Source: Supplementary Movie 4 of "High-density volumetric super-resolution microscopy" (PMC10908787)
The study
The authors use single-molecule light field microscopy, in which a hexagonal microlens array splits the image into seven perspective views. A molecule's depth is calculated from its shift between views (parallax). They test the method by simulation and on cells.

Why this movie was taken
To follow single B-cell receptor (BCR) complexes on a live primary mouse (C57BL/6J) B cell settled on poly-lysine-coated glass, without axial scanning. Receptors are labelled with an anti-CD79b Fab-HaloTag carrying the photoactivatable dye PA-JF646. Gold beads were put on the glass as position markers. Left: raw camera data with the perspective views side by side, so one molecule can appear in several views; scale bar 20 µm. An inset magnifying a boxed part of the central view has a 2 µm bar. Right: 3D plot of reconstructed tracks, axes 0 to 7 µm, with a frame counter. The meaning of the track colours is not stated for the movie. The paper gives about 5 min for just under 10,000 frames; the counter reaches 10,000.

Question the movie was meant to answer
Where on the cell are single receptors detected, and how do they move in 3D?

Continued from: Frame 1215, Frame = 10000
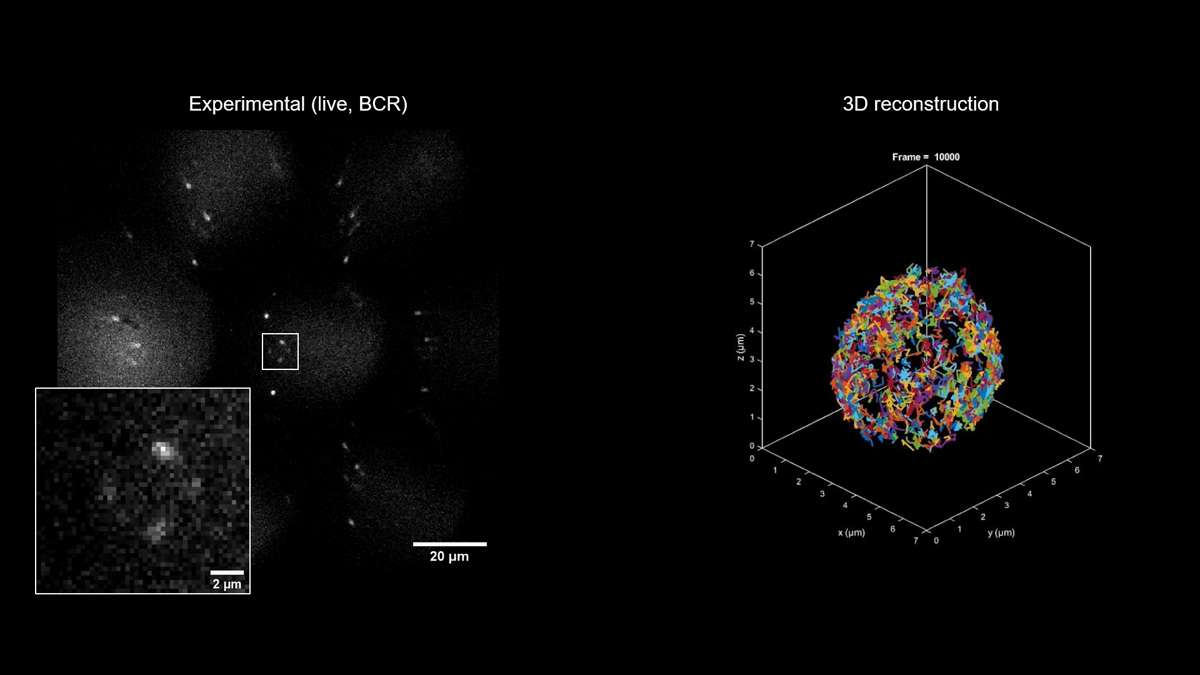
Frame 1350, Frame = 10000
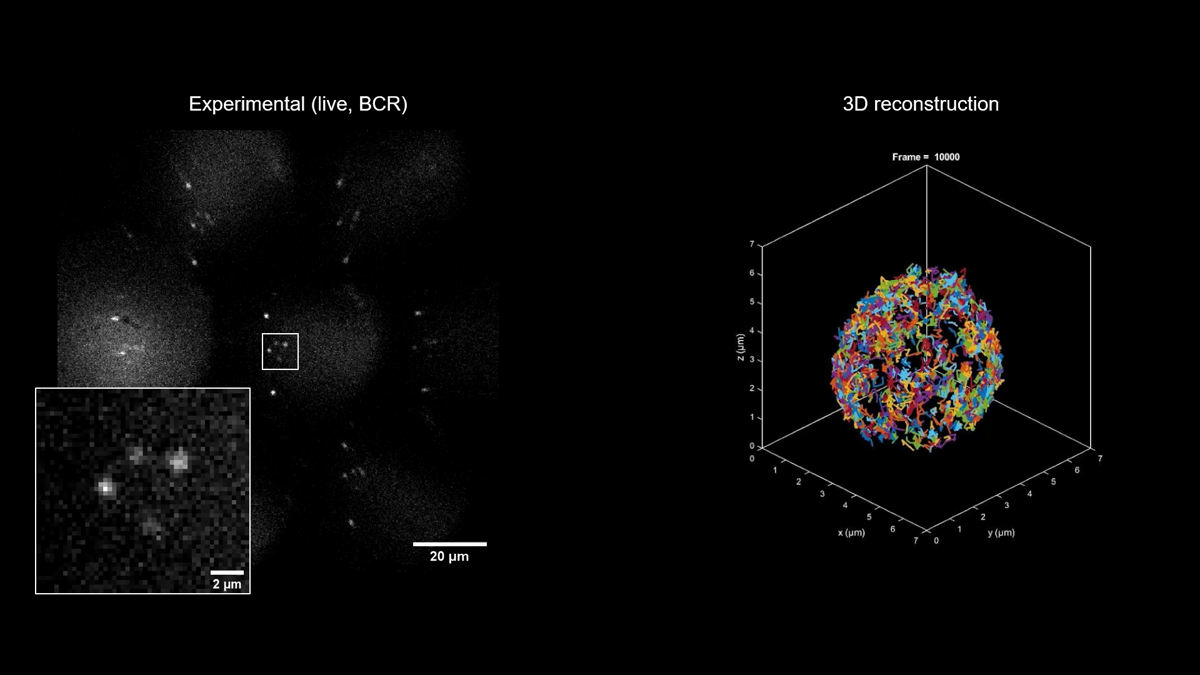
The B cell's receptors still light up all around its rim as the camera view continues; only the track plot has ended. For a while nearly all the brighter lit receptors lie along one flank and the lower edge. Then about half a dozen patches form a ring some 4-5 µm across with a dim middle, so the lopsided phase was probably uneven sampling by the dyes rather than a cap forming.

One site on the upper flank, already lit in that ring, is then bright and nearly still, moving by no more than about 0.3 µm over roughly the last second at the early playback pace. Its brightness drops by more than half between successive views, as when a dye goes dark, and a dimmer spot remains within about 0.3 µm and brightens again. That fits at least two receptors sharing the site, or one dye blinking. A second upper site stays similarly steady, while the lowest spot shifts by over 1 µm. Slow or corralled receptors could explain the steady sites, as could neighbouring receptors lighting in turn. With the plot frozen, no new tracks or reliable timing can settle this.

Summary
A resting mouse B cell carries antigen receptors, membrane immunoglobulin paired with CD79a and CD79b, in its plasma membrane. A one-armed Fab marks CD79b, and photoactivation lights a few receptors at a time, so finished tracks gradually map where receptors have been. At 0.6 s (frame 21) one track existed. By 45 s (frame 1497) roughly a hundred surrounded a sparse middle about 5 µm across. By 182 s (frame 6079) tracks covered the upper surface and flanks, and by 276 s (frame 9213) they had filled in the underside. The outline then changed little to 300 s. This build-up reflects sampling, since plotted tracks persist; it does not show receptors arriving. Sampling was uneven: of two equal gaps of 3,000 frames, the second added about twice as much track. New tracks kept landing on all sides and no lasting cap formed, consistent with receptors that were not crosslinked.

The track counter skips most frames, but the camera view does not: the same receptors stay lit across its later jumps. The camera view therefore probably covers only about a minute, and its rings of lit receptors cannot be given counter times. Brief events elsewhere could have been missed.

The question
Partly answered. Location is fairly clear: receptors are detected around most of a rounded surface about 5 µm across and similarly deep, so not only at the glass. Frames 1497, 6079 and 9457 show the tracks building this shape. Camera views beside frames 2603, 9213 and 9457 show rings of lit receptors with a dim middle, which supports it independently. The single viewing angle cannot prove that the interior is empty or that coverage is even.

Movement is less clear. Tracks visible early, as at frame 1497, are irregular, mostly under a micrometre, and none crosses the cell. In the camera view, lit spots can be followed through successive views far more often than chance would allow. They shift by roughly 0.2 µm between views about 0.15 s apart at the early playback pace, against about 0.03 µm for the beads. Local diffusion within the membrane fits, but dim spots are located less precisely, and the movie cannot separate free diffusion from confinement, brief dye emission or neighbours lighting in turn. By frame 10000, overlap hides individual paths.

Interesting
1. Tracks thickened on one flank early. A compact knot there gained tracks until at least 182 s, and another grew about half a micrometre away by frame 9457. This could be a lasting receptor-rich patch or actin corral. Confidence is low, because edge-on membrane stacks tracks. Rotating the 3D data, merging repeat detections and comparing density with simulated uniform labelling would test this; actin disruption could then test for a corral.

2. Some tracks reach about 0.3-0.4 µm beyond the early upper outline, and later tracks fill in there. Microvilli or ruffles could carry receptors outward, though cell movement or depth error could look the same. The beads drift by only about 0.1 µm sideways over the camera view. Confidence is low to moderate. A membrane dye imaged together with the receptors, with bead-based drift correction, would decide.

3. In the camera view one site on the lower rim is lit more often than any other part of the rim, and stays lit for about 4 s around frame 9213 while mostly wandering only a few tenths of a micrometre. An upper-flank site is similarly still at the end. They may hold slow receptors, or neighbours lighting in turn within a receptor-rich patch. Confidence is low to moderate for a lasting site and low for its cause. Longer tracks with a steadier dye, and fixed-cell controls, would test it.

